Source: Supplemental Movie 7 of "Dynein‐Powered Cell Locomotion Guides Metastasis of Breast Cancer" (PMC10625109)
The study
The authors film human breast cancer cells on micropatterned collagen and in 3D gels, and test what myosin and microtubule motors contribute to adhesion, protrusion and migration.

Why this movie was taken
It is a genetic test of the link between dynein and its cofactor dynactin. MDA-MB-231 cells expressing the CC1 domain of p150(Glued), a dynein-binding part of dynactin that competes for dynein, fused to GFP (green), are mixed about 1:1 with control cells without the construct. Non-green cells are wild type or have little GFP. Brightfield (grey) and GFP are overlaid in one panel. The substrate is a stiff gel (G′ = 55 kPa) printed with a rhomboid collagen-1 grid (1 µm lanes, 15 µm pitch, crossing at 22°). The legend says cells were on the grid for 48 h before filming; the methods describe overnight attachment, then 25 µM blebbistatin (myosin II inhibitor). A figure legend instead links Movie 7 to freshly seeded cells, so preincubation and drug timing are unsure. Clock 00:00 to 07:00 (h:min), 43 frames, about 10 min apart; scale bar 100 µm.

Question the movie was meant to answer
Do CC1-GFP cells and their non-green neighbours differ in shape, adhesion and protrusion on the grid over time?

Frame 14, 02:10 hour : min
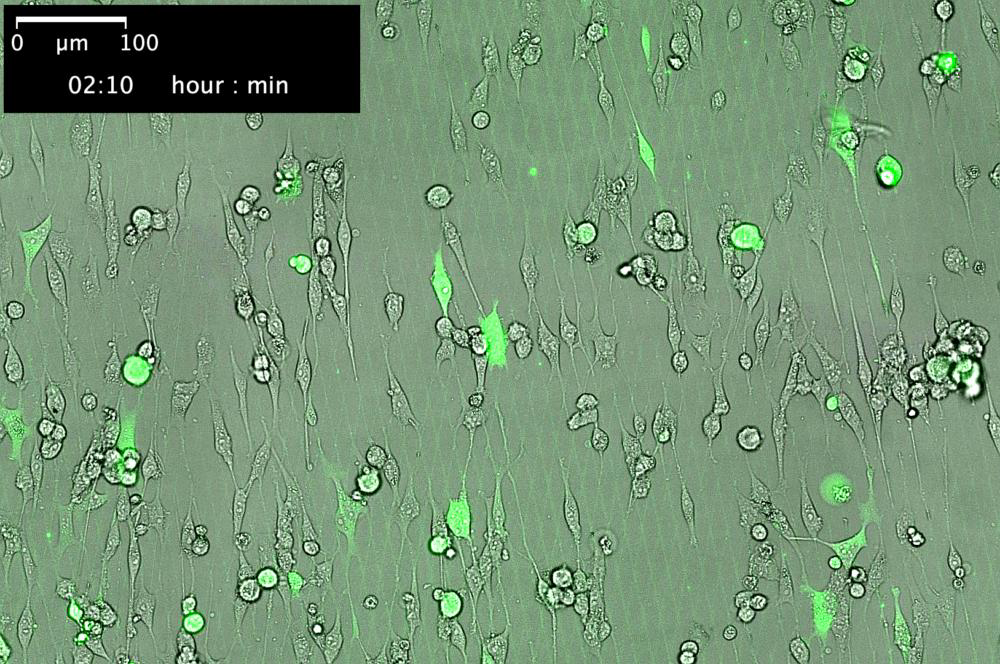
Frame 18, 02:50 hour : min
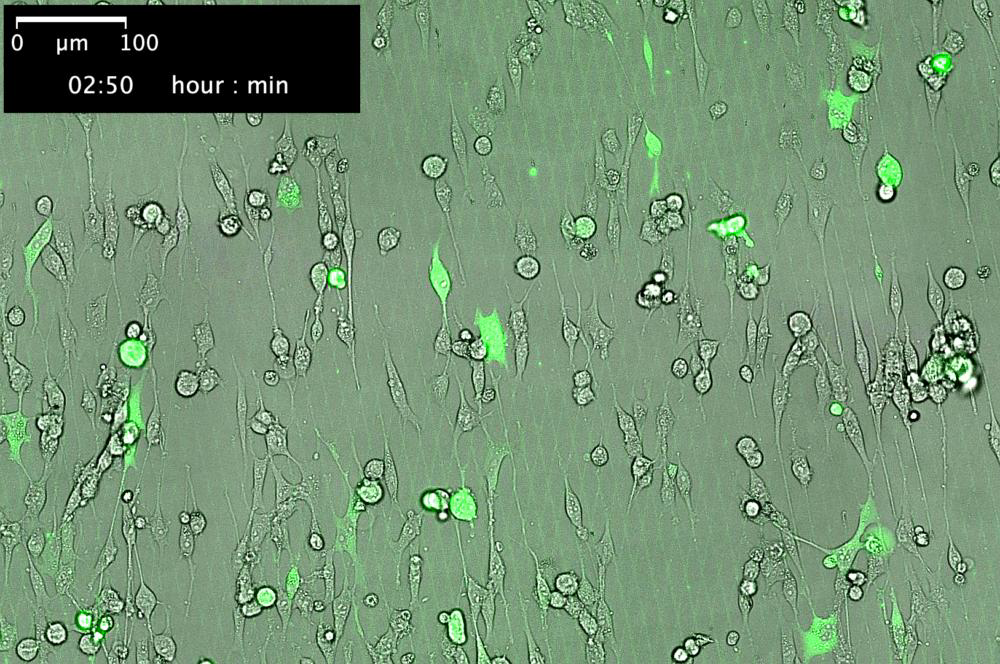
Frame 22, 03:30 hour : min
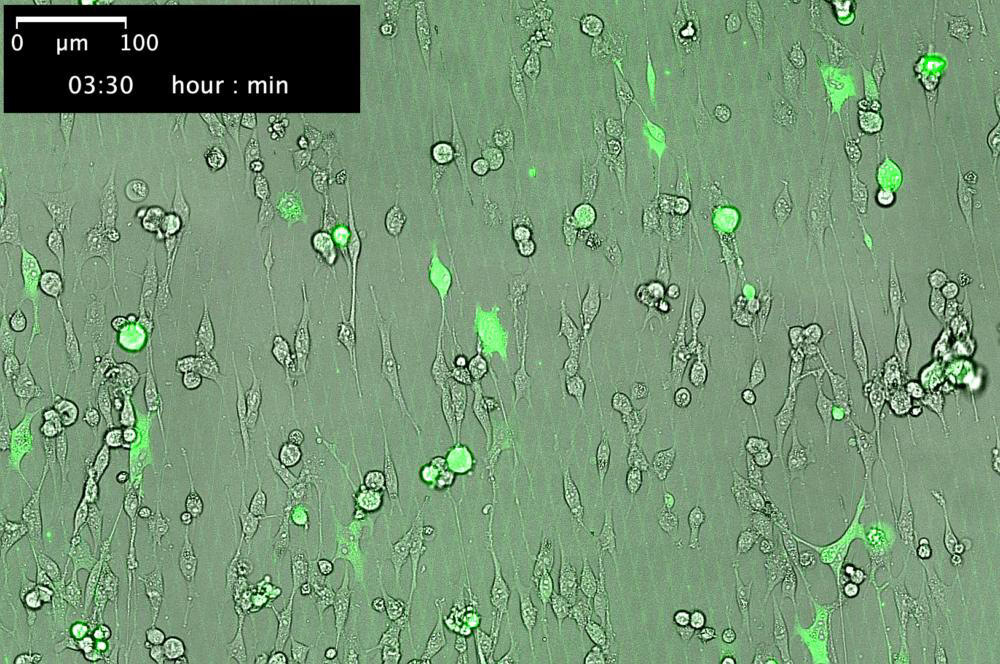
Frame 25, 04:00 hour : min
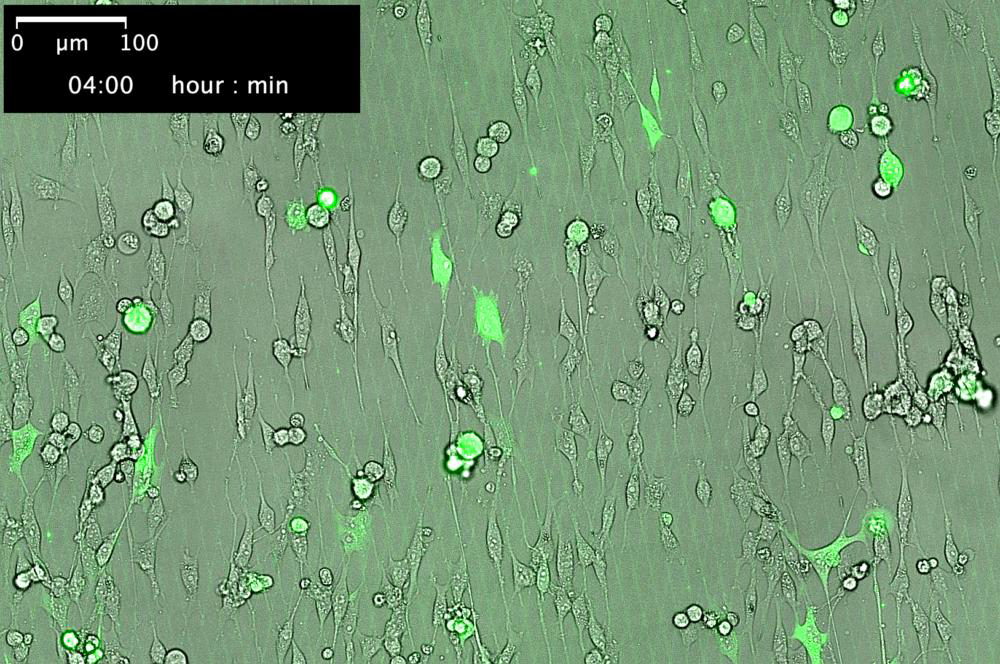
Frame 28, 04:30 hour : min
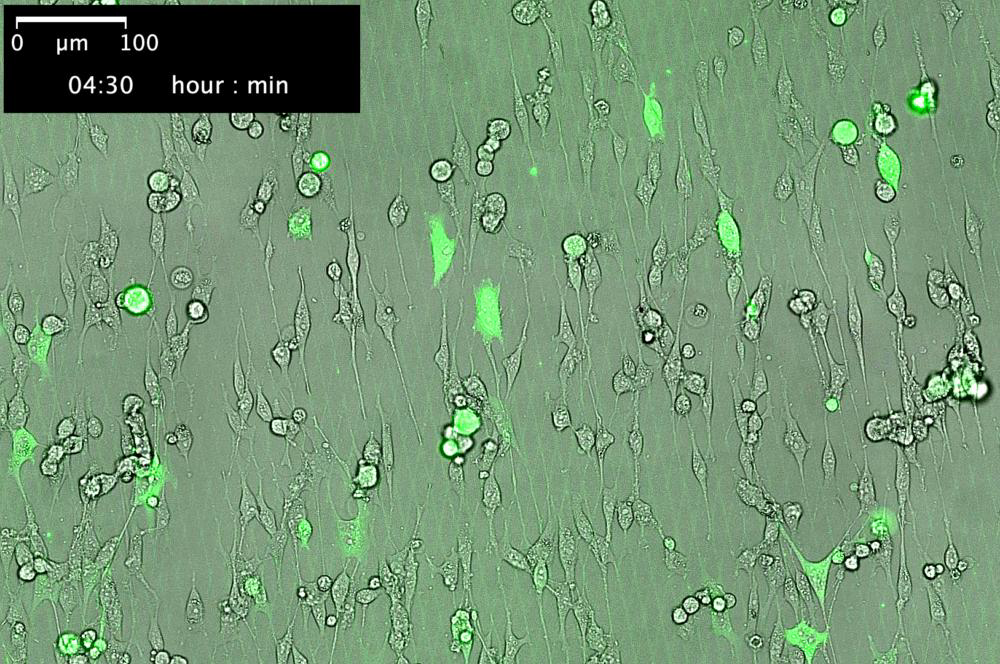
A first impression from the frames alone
CC1-GFP cells that round from a spread state stay undivided for 3-5 h, while timed non-green cells cleave within about 20-40 min. Frames: none of the three shows a cleavage into two daughters by 07:00, although several rounded non-green cells cleave. The cell rounded by 02:00 also stays almost in place, as an anchored mitotic cell would. Established: dynein-dynactin helps clear checkpoint proteins from kinetochores and organises the spindle. Inference: CC1 may cause mitotic delay, so part of the apparent adhesion defect would be a cell-cycle effect. Against this, n is three and one non-green cell also stays round for more than 3 h.

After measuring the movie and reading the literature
Some dynactin-fragment cells stay round without dividing
In one mixed culture, 11 unlabelled cells rounded up and split in about 25-50 minutes, while 4 cells carrying a dynein-blocking construct stayed round for three to five hours without splitting; a stalled cell division is likely for two of them, but no DNA marker was filmed to prove it.

The decisive tests are missing: no chromatin or spindle marker, and no GFP-only cells. The one check across movies went against specificity: Movie 3, with blebbistatin and no CC1, also accumulates round cells, one apparently for hours, though I sampled it coarsely.

What is seen is nevertheless clear. Cells about to divide become spheres and normally split within an hour. In this field 11 GFP-negative cells rounded and cleaved in about 25-50 min, median 35. None of the 3 named GFP cells divided: the right-centre cell stays round about 300 min, the upper-right 190 min and the lower-centre 230 min, all until the film ends. A fourth, faintly green cell stays round about 285 min and then blebs and shrinks, though I had to bridge one jump in its track. Two more green cells round too late to inform. So 0 of 6 green roundings end in cleavage, 4 with useful follow-up. The contrast is inflated because negatives were recognised by cleaving.

Green cells already round at the start end variously. Some bleb, become lobed, or shed a fragment and re-flatten, resembling death in mitosis or slippage. But two re-spread without a seen division, and a weakly green one breaks into lobes in a way that could be a division.

The likeliest cause is CC1 delaying mitosis in the upper-right and right-centre cells, which round abruptly and lose their visible nucleus. The lower-centre cell contracts over about two hours and is carried about 120 µm with debris, which suits detachment. Blebbistatin alone is less likely, because unlabelled cells in the same field divide. Movie 8 adds one round green cell, in a recording too jumpy to count.

The passages read in the paper do not discuss mitosis in CC1 cells. Fig. S4b arrows round green cells from this movie and S4c has many CC1 lengths of 15-30 µm, so rounded cells may feed the reported shortening. Spread green cells also exist, and I did not measure the share.

Nearest known is PMC4956306: dynein LIC depletion lengthens metaphase and kills some cells. CC1 is an established mitotic dynein inhibitor. This is a known kind of effect, and a caution for reading this experiment rather than a discovery.

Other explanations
1. Loss of adhesion in interphase (in line with the authors' reading of failed protrusion). For: the lower-centre cell contracts over about 2 h, keeps granular spots while rounding and is carried about 120 µm; (496,362) re-spreads. Against for the other two: abrupt rounding, roughly in place. 0.22.
2. Blebbistatin: mitosis with failed cleavage, or rounding by drug alone. For: persistent round cells in Movie 3; the upper-right cell elongates without a furrow for about 30 min. Against: 11 GFP-negative cells in the same field cleave. Drug timing is unsure and GFP light might inactivate it (established property of blebbistatin, not tested here). 0.12.
3. Lentivirus, sorting, GFP or light toxicity. For: no GFP-only control; several dying green cells. Against: the faint cell also stays round (n=1, with a bridged track). 0.1.
4. Tracking or display artefact. A check and frame-by-frame views argue against it, except for the f13-14 join and late frames of the lower-centre cell. 0.01 for the whole observation.

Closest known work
Nearest: PMC4956306 (opened): LIC2-dynein depletion in HeLa about doubles the time from nuclear envelope breakdown to anaphase; about 80% of mitotic cells held in metaphase for over 80 min, some dying. Same: dynein interference, long mitosis, death. Different: depletion, chromatin imaged, no CC1.
PMC5706958 (opened): p150-CC1 used as a dominant-negative dynein inhibitor in mitotic PtK2 cells; the passages read give no mitotic duration.
PMC3030593 (opened): p50/dynamitin overexpression blocks kinetochore protein transport and gives aberrant spindles.
PMC10418259 (not opened; abstract only): dynein mutation, metaphase arrest in fly embryos.
Six searches found no CC1 mitotic timing in breast cancer cells; a check was a seventh, on checkpoint silencing. Left as new: only that such cells may be mixed into this paper's CC1 shape measurements.

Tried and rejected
First ring detector printed nothing; replaced in a check. Automatic track lengths were not used as durations because crowding breaks tracks; timings are by eye. Metaphase plates were not resolvable. Movie 8 was rejected as a replicate. A GFP-positive clean division was looked for in 45 GFP-positive tracks (several are fragments of one cell or spill-over from a neighbour): none was clear, (363,490) is ambiguous. A non-green companion beside the upper-right neighbour stays round for hours, and small round non-green objects persist; they were not seen to round from a spread state and may be dead or unattached. My earlier suggestion that low CC1 levels suffice rests on one cell with a bridged track and is withdrawn.

